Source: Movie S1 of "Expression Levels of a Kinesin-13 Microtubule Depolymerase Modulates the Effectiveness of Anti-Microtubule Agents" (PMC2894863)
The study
The authors use cultured Drosophila S2 cells to ask whether the amount of a microtubule-regulating protein in a cell matters for the action of the anti-microtubule drug colchicine, which binds tubulin. The protein here is KLP10A, a kinesin-13 already known as a microtubule depolymerase. They lower it by RNAi or raise it by expressing a tagged copy.

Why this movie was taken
It is the live-imaging part of the over-expression experiments. S2 cells on Concanavalin A-coated glass were transiently co-transfected with KLP10A-EGFP and mCherry-tubulin, induced overnight with copper sulfate, so expression varies from cell to cell. Two panels show the same field in greyscale: left, KLP10A-EGFP (brightness reports the amount and location of the tagged protein); right, mCherry-tubulin (microtubules plus unpolymerised tubulin). Spinning disk confocal, 100x objective, one image every 10 s, 70 frames in the file. Colchicine (4 µM) is added at about frame 17 (about 170 s). No clock or scale bar is visible in the frames supplied.

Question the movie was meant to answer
How do microtubules behave before and after colchicine is added, and does this depend on how much KLP10A-EGFP a cell expresses?

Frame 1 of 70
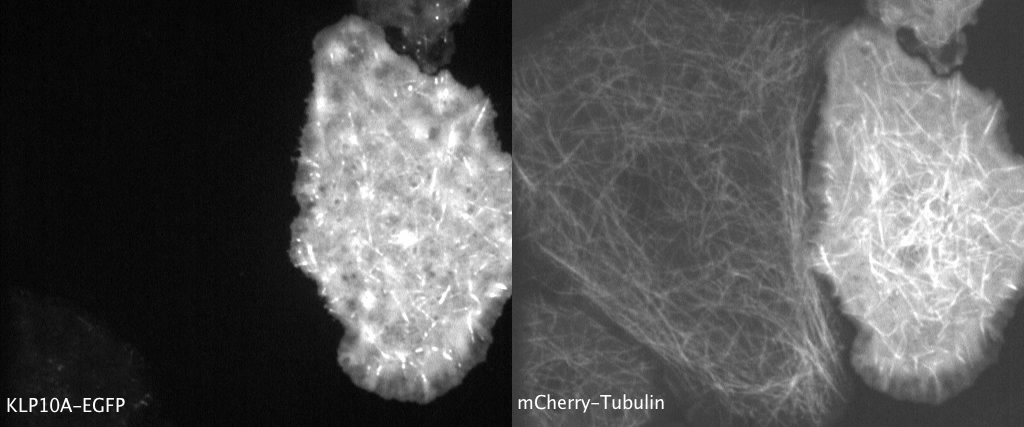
These S2 cells, spread flat on Concanavalin A, hold microtubules that constantly exchange tubulin dimers with a soluble pool. KLP10A, like other kinesin-13s, is known to use ATP to bend protofilaments at microtubule ends and so promote depolymerisation, while colchicine binds free dimers and, once they incorporate, poisons growing ends. The experiment asks whether the dose of the depolymerase changes what the drug does, and the mixed expression lets neighbouring cells serve as comparisons.

Before drug, one cell contains abundant KLP10A-EGFP, both diffuse in the cytoplasm and concentrated on puncta and short rods, some near the cell margin; these are probably microtubule ends and segments, with the lattice decorated because the protein is in excess. This cell still has a dense array, but many of its microtubules look short and straight over a strong tubulin haze. That haze may mean more unpolymerised tubulin, or simply more mCherry-tubulin expression. The large adjacent cell has no detectable KLP10A-EGFP, though its endogenous KLP10A would be invisible, and it keeps long, curving microtubules, bundled along its edges. A third cell expresses only a trace and also has a filamentous network. So high KLP10A has not eliminated polymer; whether it alters turnover needs later frames.

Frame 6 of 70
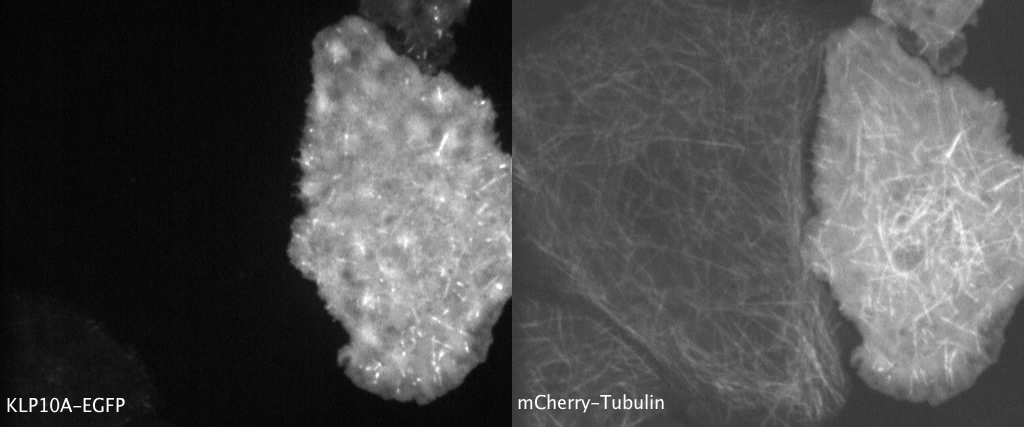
Before drug, the KLP10A-rich cell maintains a dynamic array rather than losing its microtubules. Many of its KLP10A-EGFP puncta and short rods appear, shift or vanish between 10 s images, while others keep appearing, including near the margin. That fits rapid turnover of microtubule ends, though sliding by motors, known in S2 cells, and movement in and out of focus could contribute. One prominent rod coincides with a bright tubulin segment, supporting the earlier guess that excess KLP10A coats microtubule lattice, perhaps of a small bundle, as well as ends.

The neighbour without detectable KLP10A-EGFP also rearranges its interior filaments but keeps its long edge bundles, so its network persists while individual microtubules change. Both cells look fainter and less filamentous at the end, and sharpness fluctuates in both over the interval, so this is probably focus drift, not depolymerisation. The tubulin-poor oval emerging in the KLP10A-rich cell may be an organelle excluding tubulin. Growth and shrinkage rates cannot be compared reliably here.

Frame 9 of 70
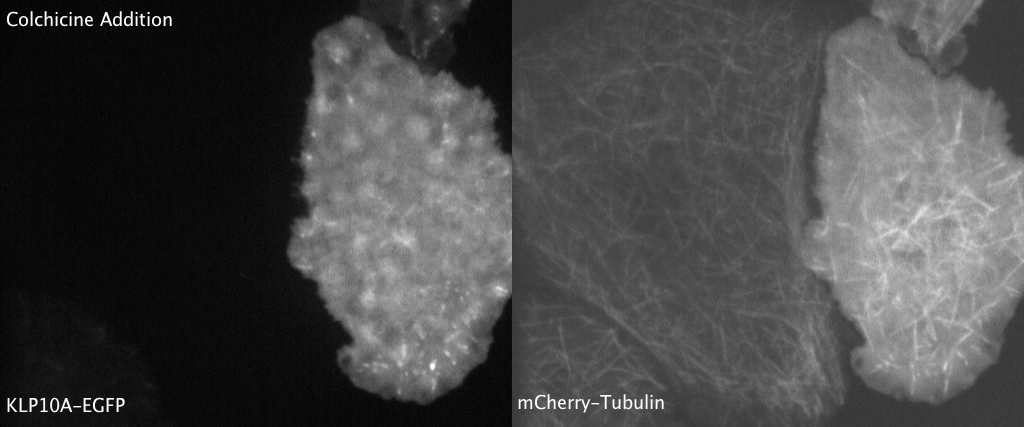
The KLP10A-rich cell is still remodelling its microtubules as the on-screen colchicine label appears (frames 7 to 9), and nothing yet marks a drug response. Its KLP10A-EGFP puncta and short rods thin out progressively in the interior, leaving mostly diffuse protein, although many persist at one pole. The prominent KLP10A-coated rod fades to faint spots, while its tubulin segment swings to a new angle and stays clear. That microtubule or bundle therefore survives; the motor may have thinned along it, or the segment may have tilted out of the best plane.

The label conflicts with the background, which puts drug near frame 17, so exposure here is either just beginning or still to come. Stalled growth would not necessarily strip the motor, because KLP10A is reported to stay on plus ends after EB1 leaves in interphase cells (PMC4154291). The neighbour without detectable KLP10A-EGFP loses filament sharpness in the same proportion while keeping its network and edge bundles, so focus drift explains most of the fading and no expression-dependent difference is visible.

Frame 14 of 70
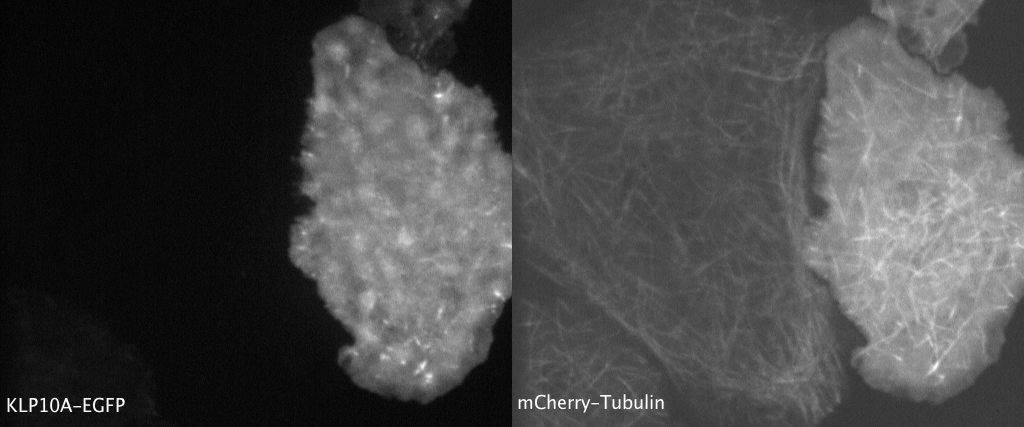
The KLP10A-rich cell keeps a dense microtubule array and is still remodelling it in the first minute or so after the colchicine label. Its KLP10A-EGFP puncta and rods return within one 10 s image and then fluctuate, so the earlier dimming was probably mostly focus drift and gives little support for early drug-induced release. At one pole, thick, short rods give way to fewer, smaller puncta, while a longer tubulin filament there briefly carries a faint line of KLP10A. Microtubules across the cell centre look finer and more interwoven, which argues against rapid wholesale disassembly.

The neighbour without detectable KLP10A-EGFP keeps its edge bundles and reshuffles its filaments, but its central network looks somewhat sparser and is left with shorter, scattered pieces. That could be early loss of the more dynamic microtubules, or drift in the focal plane. Colchicine must first enter and bind free tubulin slowly, so a lag is plausible. High KLP10A has not visibly hastened polymer loss so far.

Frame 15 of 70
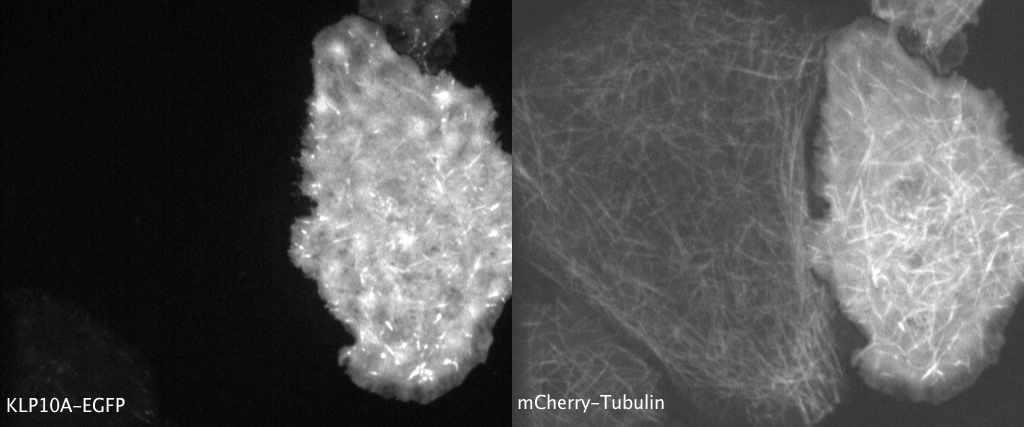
The KLP10A-rich cell still has a dense microtubule array, with many ends carrying the motor. KLP10A-EGFP resolves into short rods throughout the interior and small streaks at the margin, many pointing roughly toward the edge, plus fainter lines along filaments. This fits strong end binding with weaker lattice binding by the excess protein. Long, curving microtubules are also clear, so high KLP10A has not reduced the array to short pieces.

This is unlikely to be a 10 s burst of recruitment or assembly: the cell without detectable KLP10A-EGFP and the trace expresser sharpen at the same moment, so refocusing is the likelier cause. The neighbour's central filaments also reappear, so the sparseness I suggested at frame 14 as possible early loss was probably focal drift.

By the movie's own label (frames 7 to 9) this is about 80 s into drug; by the background's frame 17 it is still pre-drug. Either way, neither cell shows net polymer loss yet.

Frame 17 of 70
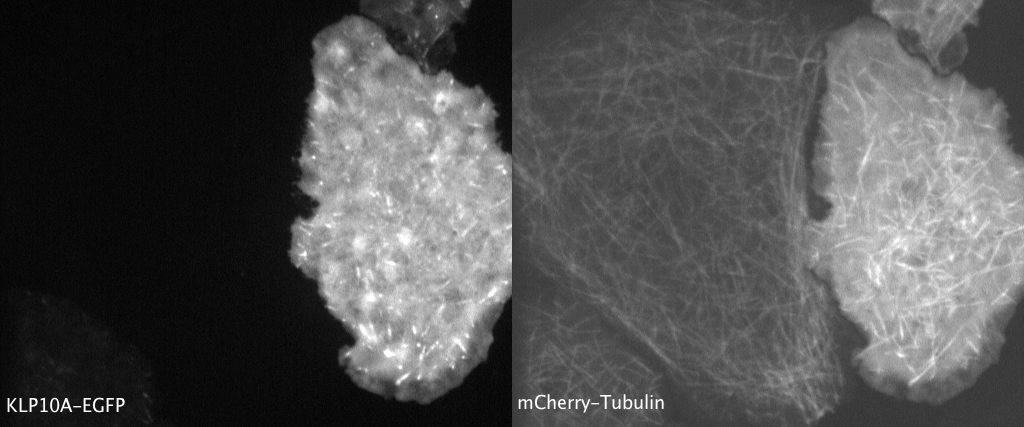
The KLP10A-rich cell remodels much of its microtubule array within 20 s. Many interior filaments cannot be matched from one 10 s image to the next, while others, such as a straight segment on the side facing the neighbour, persist. Growth and shrinkage, sliding by motors, and bending through the focal plane could all contribute.

Its filaments and interior KLP10A-EGFP rods look somewhat fewer by the end, but this is not net loss: filament contrast falls by about a tenth here and by the same fraction in the neighbour without detectable KLP10A-EGFP, and the narrower pole thins no more than the rest. A small focus change explains it. Rods persist at the pole opposite the narrower one and along the margin, so many ends still hold the motor, and the neighbour keeps long, interlaced filaments.

This is therefore ongoing turnover without a visible drug response, whether drug has been present for about 100 s, as the on-screen label implies, or is only now arriving, as the background states.

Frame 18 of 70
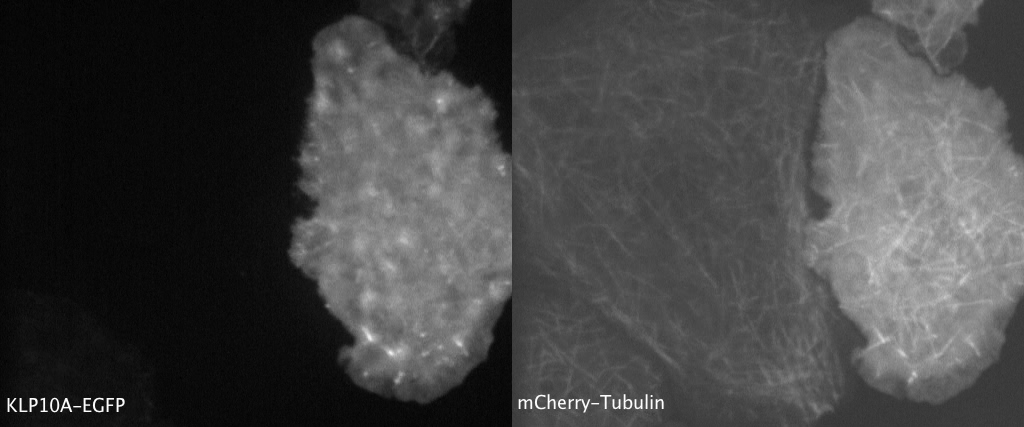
The KLP10A-rich cell loses sight of nearly all its interior KLP10A-EGFP rods within one 10 s image, yet its microtubules are still there: filaments cross the centre, and a few short segments near the pole that kept its rods still coincide with bright KLP10A. If the motor had simply left microtubule ends, the diffuse pool should have held steady or risen slightly. Instead that pool dims too, which points to a change in focus.

The KLP10A-undetectable neighbour supports this, because its network and edge bundles fade and blur at the same moment, as does the trace expresser's signal. Pipetting drug could have disturbed the focal plane if it was added at frame 17, though the on-screen label ran ten frames earlier and similar dips need no such cause. A small, rapid release of KLP10A from ends that stop growing could be hidden beneath this, but colchicine's slow binding to tubulin makes an effect this abrupt unlikely. Neither cell shows convincing polymer loss; what matters is whether the rods return once focus recovers.

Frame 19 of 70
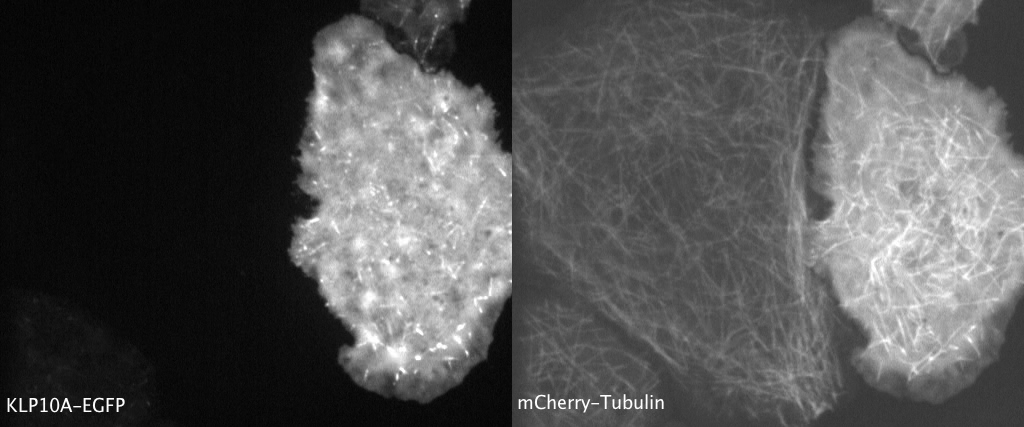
The KLP10A-rich cell still has a dense microtubule array, and many of its ends still carry the motor. Short KLP10A-EGFP rods reappear throughout the interior and along the margin, several pointing toward the edge, with fainter lines that suggest weaker lattice binding. The diffuse pool brightens too, which release from ends followed by rebinding would not explain. The neighbour without detectable KLP10A-EGFP and the trace expresser sharpen in the same 10 s, so this supports the focus explanation given for frame 18.

The central network of interlaced filaments is clear again, and the contrast of filaments over haze, judged against the neighbour, is the same as at the start of the movie. The neighbour also keeps long filaments and edge bundles. So about 120 s after the on-screen label, or 20 s after the background's time of addition, no polymer loss is visible at either KLP10A level, plausibly because the drug must still enter and bind tubulin slowly.

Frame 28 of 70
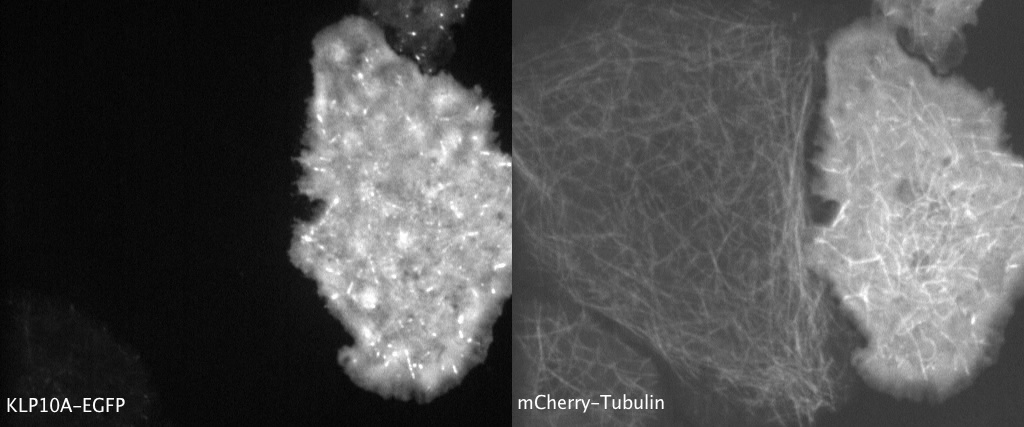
The KLP10A-rich cell is beginning to lose microtubule polymer. Over 90 s, its dense, interlaced array becomes gradually sparser, with finer filaments over a more even tubulin haze. Filament contrast relative to the neighbour falls by about 12% overall, most at the pole opposite the narrower one. There, the clustered KLP10A-EGFP rods hold until about frame 23, then give way to smaller, separate puncta and short streaks, as if thick or bundled segments had broken up or shortened. The neighbour without detectable KLP10A-EGFP keeps clear filaments and its edge bundles, so focus alone does not explain this.

The adjoining weaker expresser changes more plainly. At frames 20 to 24 its microtubules, lined with KLP10A, reach into a thin extension beside the narrower pole; by frames 27 to 28 few filaments remain there, and KLP10A is in bright spots, probably on shortened ends.

Ends in the KLP10A-rich cell still carry the motor, and its puncta still change between images, so any drug effect has not stripped KLP10A away. The onset, roughly 150 s after the on-screen label, fits slow colchicine binding, with excess depolymerase perhaps hastening loss.

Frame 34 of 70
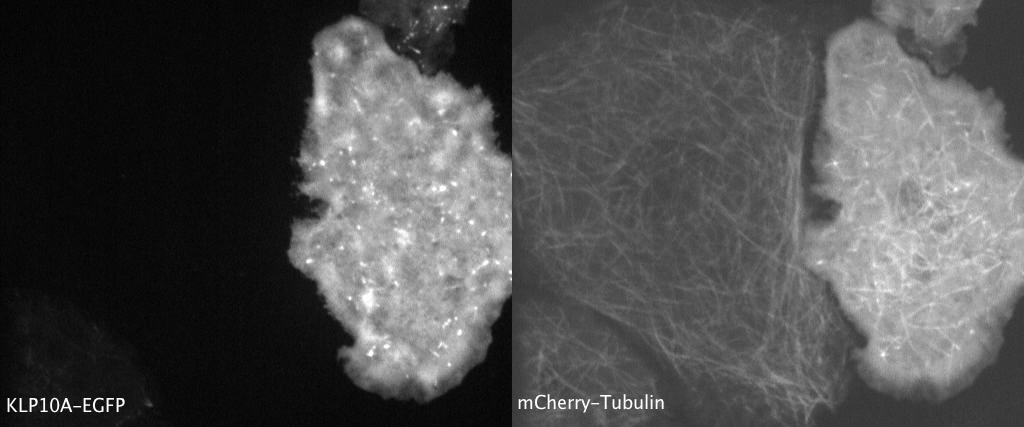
The KLP10A-rich cell is changing how its microtubule ends hold the motor, probably because growth is slowing as colchicine takes effect. Over this minute, many KLP10A-EGFP rods and the faint lattice lines, still clear at frames 29 to 30, give way to compact puncta, although some short streaks survive. Clearly elongated sites fall from about a fifth of the brightest ones to less than a tenth. Many puncta stay sharp, so blur alone is a poor explanation. In other work, EB1-dependent plus-end comets shorten as growth slows; KLP10A retained on stalled or shrinking ends could look like this, as could loss of the decorated lattice behind them.

Its tubulin haze is even toward the narrower pole, and small tubulin spots near the margin coincide with KLP10A, perhaps microtubule remnants. Many central filaments persist, so net loss remains partial. The neighbour without detectable KLP10A-EGFP keeps long filaments and its edge bundle. The adjoining weaker expresser, by contrast, has lost almost all filaments from its thin extension, leaving KLP10A on spots and a few short pieces, some still streak-like at frame 34.

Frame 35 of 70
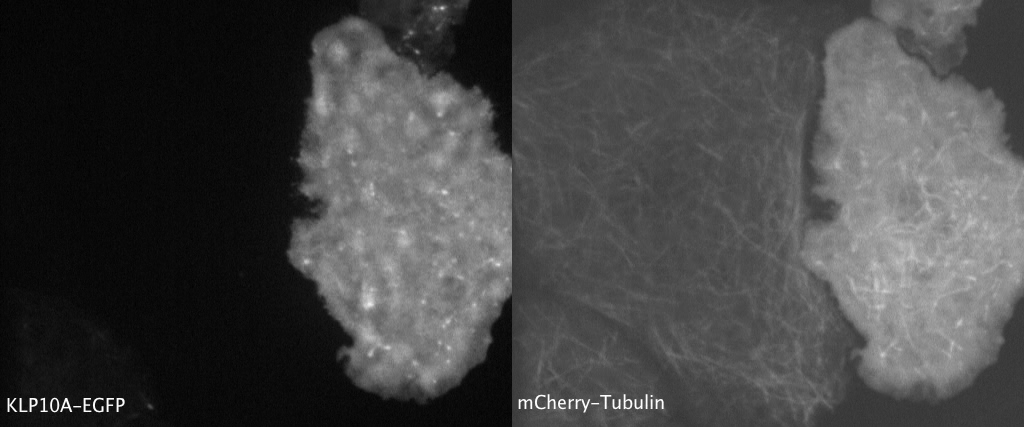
The KLP10A-rich cell probably did not release its motor in this 10 s, although most of its sharp KLP10A-EGFP puncta fade. Protein leaving microtubule ends should hold or slightly raise the diffuse pool, but that pool dims too. The neighbour without detectable KLP10A-EGFP softens at the same moment, its filaments and edge bundle both blurring, so a focus shift like that at frame 18 is the likelier cause. The broad KLP10A patches outlast the puncta, so they are probably thicker cytoplasm or larger accumulations rather than single microtubule ends.

The puncta still visible at the margin and at the pole opposite the narrower one show that some ends or remnants keep the motor. Curving filaments persist across the cell centre, while the narrower pole remains mostly tubulin haze, so the partial loss proposed earlier has not visibly advanced. A small real loss could be hidden beneath the blur; refocused frames must decide.

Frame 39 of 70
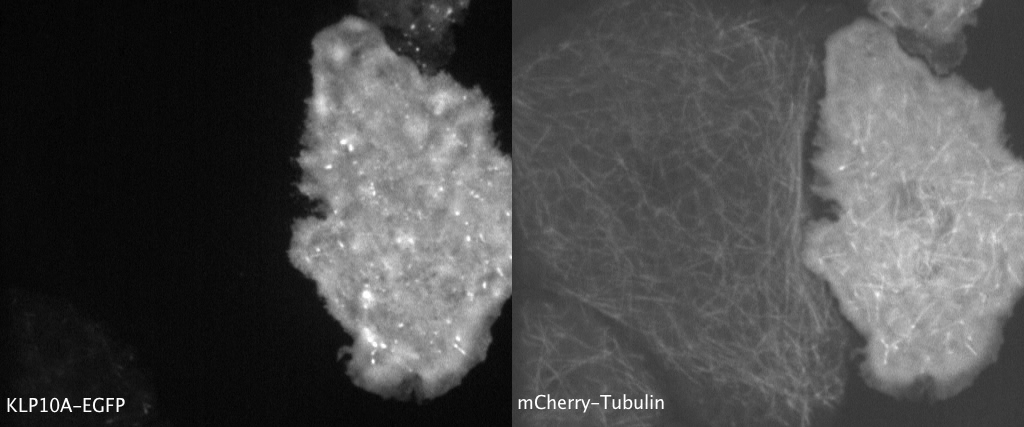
The KLP10A-rich cell still holds the motor at many microtubule ends or remnants about 320 s after the on-screen drug label. Its KLP10A-EGFP puncta return over the last 20 s as the neighbour's filaments also sharpen, so frame 35 was a focus dip rather than release. Even in better focus, KLP10A appears mainly as compact puncta and short streaks, with few of the earlier lattice lines. That supports the shift proposed at frame 34, probably slowed growth or loss of decorated lattice. One spot near the margin facing the neighbour again coincides with tubulin.

This cell's polymer loss is still partial: short segments and some longer filaments cross its centre, while the narrower pole stays mostly haze. A thin area and a small notch deepen at the opposite pole's edge, probably local lamellar retraction, with no clear link to microtubules. The weaker expresser's extension now has no clear filaments and holds KLP10A in round spots, so it too has responded. The neighbour keeps a dense network of long filaments and clear edge bundles, so the difference between cells with and without detectable extra KLP10A looks more credible.

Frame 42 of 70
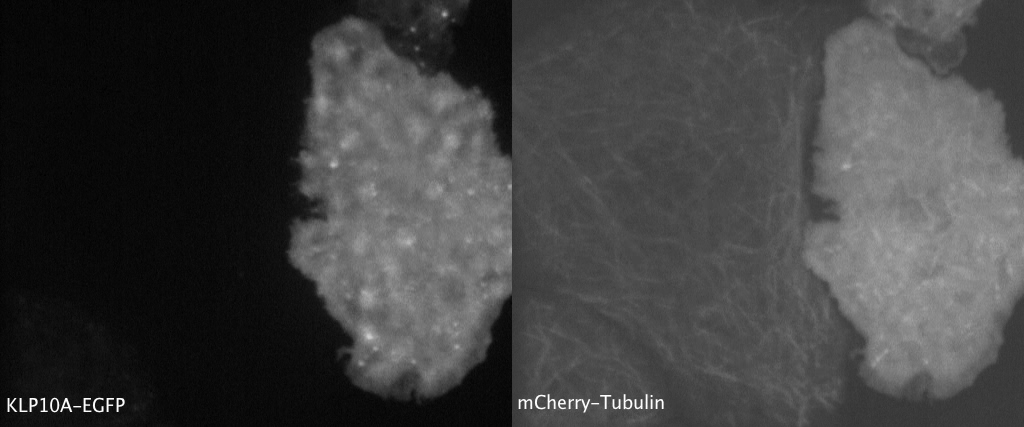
The KLP10A-rich cell may be losing more polymer, but this 30 s stretch cannot establish it. Most of its KLP10A-EGFP puncta fade step by step while the diffuse pool dims too, and the neighbour without detectable KLP10A-EGFP also blurs. As at frames 18 and 35, gradual defocus therefore explains much of the change better than release of the motor. Broad KLP10A patches again outlast the sharp puncta, as expected for thicker cytoplasm.

One KLP10A-decorated rod near the pole opposite the narrower one resolves into separate puncta before most of the blur develops. That could be loss of the coated lattice between them, in line with the shift proposed at frame 34, though one rod is weak evidence. A margin spot facing the neighbour still carries both tubulin and KLP10A, so at least one remnant keeps the motor.

The KLP10A-rich cell's central filaments sink into an almost even tubulin haze, whereas the neighbour still shows long filaments and edge bundles. That fits greater loss at high KLP10A, but the stronger haze would also hide filaments more readily.

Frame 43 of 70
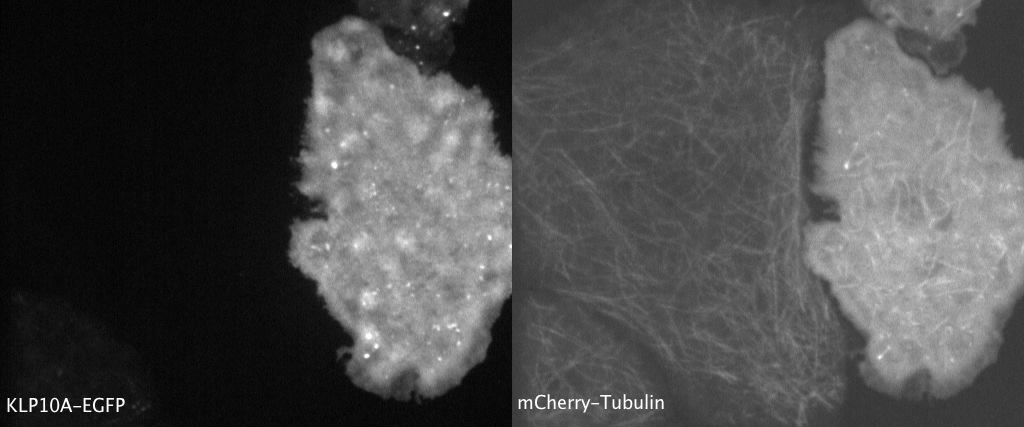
The KLP10A-rich cell still holds a reduced but real microtubule array about 360 s after the on-screen drug label. Curving filaments stand out again across its centre and toward the side away from the neighbour, so the near-even haze at frame 42 was mostly defocus, not further polymer loss. Its KLP10A-EGFP puncta and diffuse pool brighten together as the neighbour and the trace expresser sharpen, again pointing to refocusing rather than 10 s of rebinding or regrowth.

This sharper view still supports partial loss. The narrower pole and much of the margin have few filaments over tubulin haze, and KLP10A sits mainly in compact puncta, with only a few short streaks and almost no lattice lines, even beside clear central filaments. The motor probably persists at stalled or shrinking ends, and the bright margin spot again carries tubulin, perhaps as a remnant. The neighbour without detectable KLP10A-EGFP keeps a dense network reaching its edges, so the expression-dependent difference remains credible but incomplete.

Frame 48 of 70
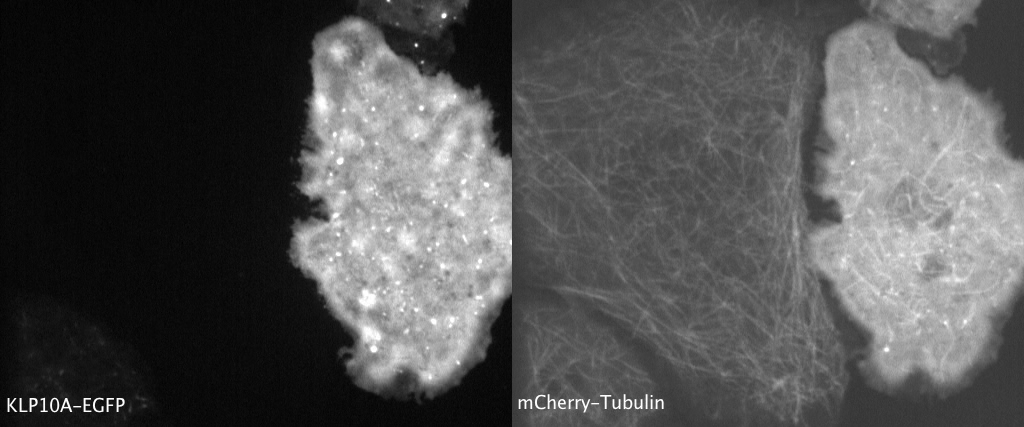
The KLP10A-rich cell keeps the motor on many compact sites about 410 s after the on-screen drug label, while a subset of its microtubules survives. Its KLP10A-EGFP puncta become sharper and more numerous over 50 s, but the neighbour's network and edge bundles sharpen too, so improving focus probably explains much of the gain. Even so, most puncta stay round, with only a few faint streaks centrally, unlike the rods at frame 19. That strengthens the proposed shift to stalled or shrinking ends. The largest punctum near the margin facing the neighbour keeps its tubulin and creeps only slowly inward, as expected for a remnant or aggregate rather than a growing end.

Long, curving filaments remain in this cell's centre, beside tubulin-poor areas that are probably organelles, and some reach the narrower pole. The survivors may be more stable microtubules, but the loss is real: filament contrast relative to the neighbour is about a fifth below its pre-label level. The array also rearranges less between images than early on, while the neighbour's turns over as before, which fits slowed dynamics. The weaker expresser holds a few round, nearly static spots in an extension without filaments, whereas the trace expresser still shows faint KLP10A streaks, so the compact pattern may depend on higher expression.

